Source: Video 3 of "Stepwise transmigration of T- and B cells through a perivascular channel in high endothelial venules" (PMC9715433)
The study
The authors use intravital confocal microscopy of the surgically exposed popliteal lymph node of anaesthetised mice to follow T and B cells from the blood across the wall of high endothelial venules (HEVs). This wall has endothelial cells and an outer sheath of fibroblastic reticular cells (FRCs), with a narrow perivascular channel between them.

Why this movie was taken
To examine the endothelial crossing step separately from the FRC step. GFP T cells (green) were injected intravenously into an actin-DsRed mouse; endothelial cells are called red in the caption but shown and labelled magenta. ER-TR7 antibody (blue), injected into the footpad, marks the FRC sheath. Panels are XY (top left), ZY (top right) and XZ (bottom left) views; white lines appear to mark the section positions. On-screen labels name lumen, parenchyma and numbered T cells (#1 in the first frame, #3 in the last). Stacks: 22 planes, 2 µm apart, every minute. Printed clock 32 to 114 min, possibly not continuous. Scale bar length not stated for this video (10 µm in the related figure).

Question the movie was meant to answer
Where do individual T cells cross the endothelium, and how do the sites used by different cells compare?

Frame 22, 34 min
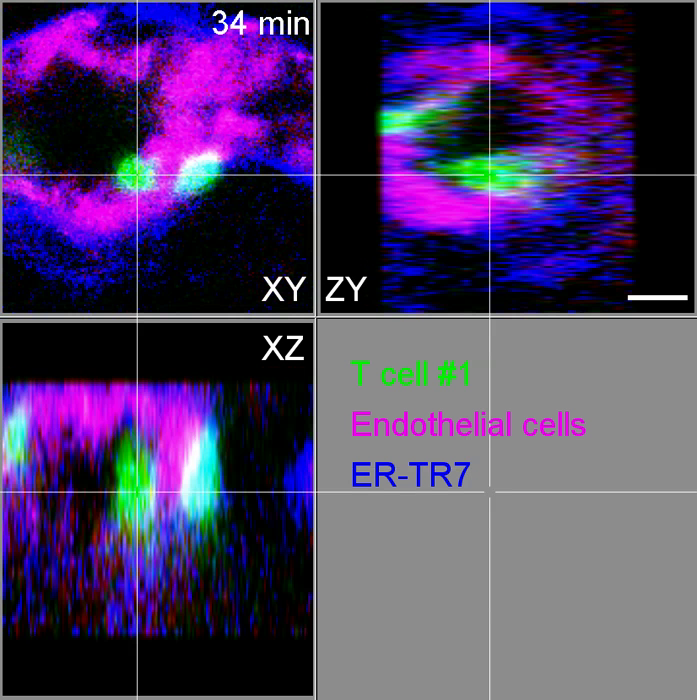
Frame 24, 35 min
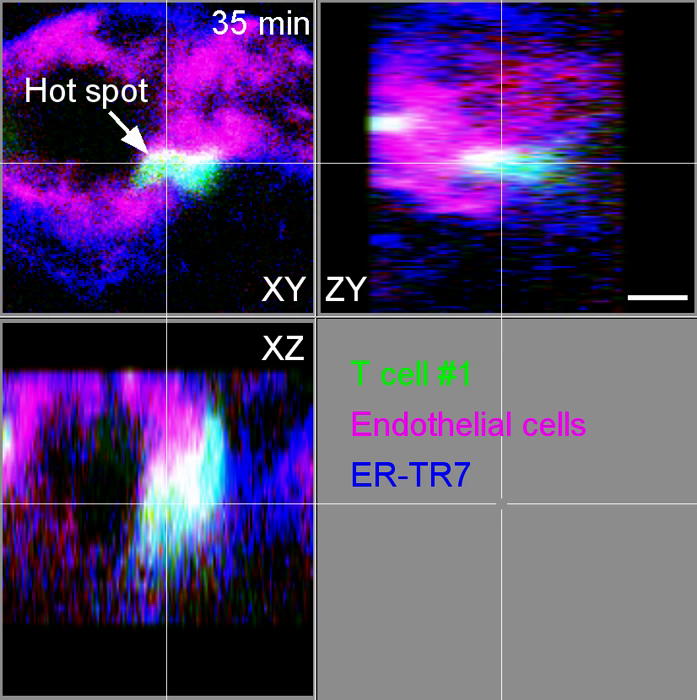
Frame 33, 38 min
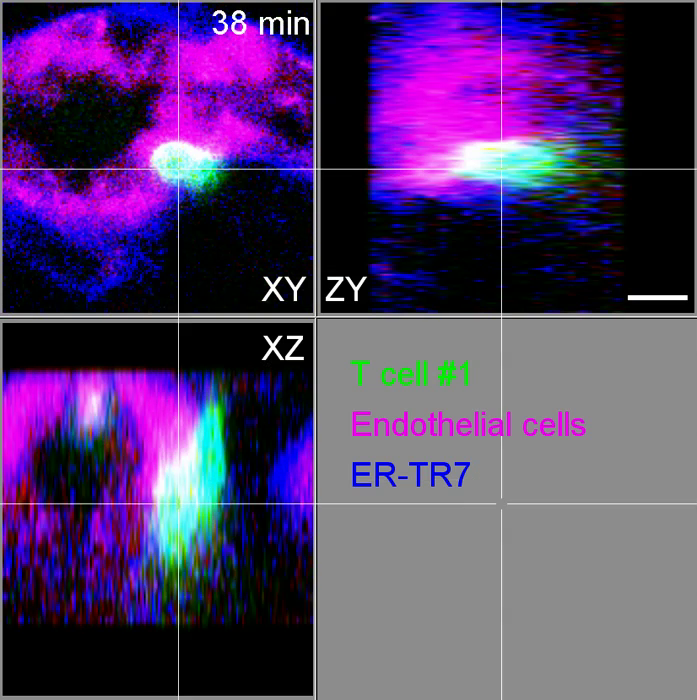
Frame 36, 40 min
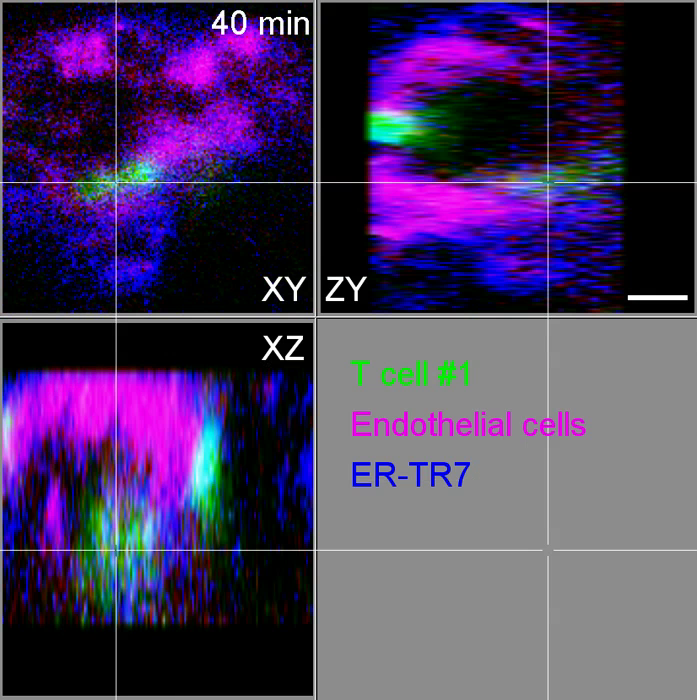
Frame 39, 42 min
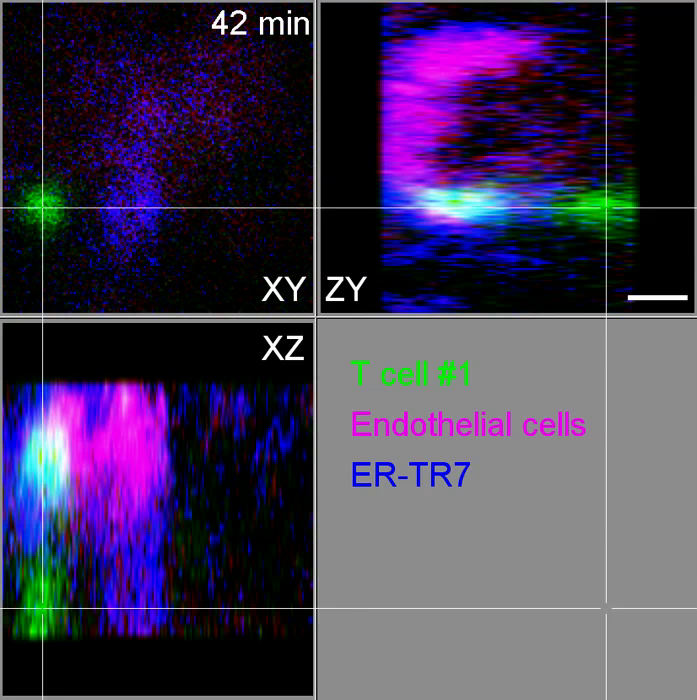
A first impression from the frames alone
Three T cells use one endothelial entry site over about 70 minutes. T cells #1, #2 and #3 each lodge in the same luminal recess (33-34, 67 and 105 min) and enter the wall there (35, 68 and 106 min), within less than one T-cell width once the wall is aligned. No lasting hole is visible at 66 or 104 min, so the site outlives each crossing. That favours a durable local property of the endothelium over a hole left open. Since arrest coincides with crossing, the choice of site may be made at the adhesion step. The authors label the site 'Hot spot', but the cells were selected for display.

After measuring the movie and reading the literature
Three T cells enter at one wall site
In one lymph-node vessel, three of the three T cells chosen for display pass through the same small patch of the vessel lining about half an hour apart, as the authors already report, but nothing here shows what makes cells use that patch or rules out chance.

Two parts of the finding do not stand. First, the idea that cells choose the site when they adhere. Fig 1C appears, by eye, to show this same vessel a few minutes earlier: its 7-8 min panels match 33-34 min here. Its T cell adheres elsewhere, crawls along the lining and crosses in the same notch about 3-4 min before #1. It is the extra GFP cell beside the site at 32 min. For the three displayed cells, sampling is too coarse to separate lodging from crossing. Second, "no lasting hole": DsRed is clipped at 66 min, and at 104 min the wall is DsRed-poor beside the site but equally so elsewhere.

The co-location itself is real in XY. With the wall registered, 3 of 3 cells lodge within 2.2 µm and cross within about 2.5 µm, with up to 2 µm registration error; a cell is about 8 µm wide. Depth is poorer. Cursors agree, but registering the wall in the ZY views allows about 6 µm of separation, and axial blur is 15-20 µm. Video 1 shows the same vessel on the same clock and repeats the three arrests within about 4 µm, with no GFP cell at the site at 66 or 104 min.

Does this imply a preferred site? The test needed, every crossing mapped in 3D against random placement, cannot be run on these files. Two substitutes are mixed. In Video 1, GFP cells pass the arrest and then the crossing position five times, three of them in intervals Video 3 leaves out; but 11-21% of vessel positions are visited as often, and a projection cannot show crossing. In a toy null with assumed vessel areas, at least one of 14 mice gives three random crossings within 4 µm with probability 0.15-0.74, and within 6 µm 0.52-0.99. One chosen triple is weak evidence. The stronger evidence is the paper's counts, up to five transferred and 12 endogenous cells. V5 agrees for 2 of 3 B cells, with the third unmeasurable.

A predecessor effect stays open for #1, less so for #2 and #3, and unlabelled endogenous cells are unseen. The cause is untested.

The finding is the paper's own: title card, Fig 3A with the same cells and minutes, and Figs 3E-G. The authors say the mechanism was not elucidated. Others report mostly junctional HEV crossing, junctional neutrophil hot spots and second-wave neutrophils following the first. What remains is a caution about chance and about crawling to the site.

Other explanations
1. Chance plus choice of the best example, 22%. For; the paper's averages (1.3 cells per site, ratio 0.19) are reachable at random if "same site" means about 8-10 µm on 12,000-22,000 µm². Against: five cells at one site is rare in most of those settings, and endogenous counts reach 12. Vessel area is my assumption.
2. Follow-the-leader, 13%. For: the Fig 1C cell crosses about 3-4 min before #1 and is still beside the site; V1 shows GFP passages 7-14 min apart at 67-95 min; endogenous cells are unseen. Against: no GFP cell at the site just before #2 (66 min) or #3 (104 min). Neutrophil precedent at 5 min.
3. A hole left open, 5%. For: DsRed-poor stretch at 104-105 min. Against: equal dips elsewhere. Cytoplasmic DsRed cannot settle it.
4. Trapping by the recess or flow: untested; a form of the best explanation.

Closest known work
Nearest: PMC9715433 (source, opened): same cells, site and claim. Nothing about the co-location is left as new. Left over are two small cautions: Fig 1C seems to add a fourth cell that reached the site by crawling, and chance was not excluded for trans-EC clustering in what I read.
PMC6581778 (opened, passages): about 90% of naive lymphocytes cross HEVs between endothelial cells; passages read do not report repeated use of one site.
PMC8437435 (opened, passages): junctional membrane protrusions as neutrophil hot spots; inflamed or cultured endothelium.
PMC10407253 (opened, passages): second-wave neutrophils cross nearer first-wave ones than random points, 5 min interval, TNF.
"Exit ramps" in HEVs (source reference 11): known to me only through the source text; not found by search.

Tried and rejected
Drift or splicing as the cause of co-location: rejected by wall registration and by V1. My earlier depth statement (centroids within 1.8 µm) is withdrawn: wall-based ZY registration allows about 6 µm. My earlier statement that the omitted intervals could not be examined is withdrawn: V1 covers them, in projection only. An open hole at 104 min: not accepted. V5 third cell: not measurable, merged. Slab edges and horizontal cursors from my first script were unreliable in some frames. The label arrow contaminates DsRed at 106 min. Cannot be run here: 3D map of every crossing against random placement, and junction or ligand labels. In V1, large drift corrections (>25 px) were set to zero and perspective was not corrected.

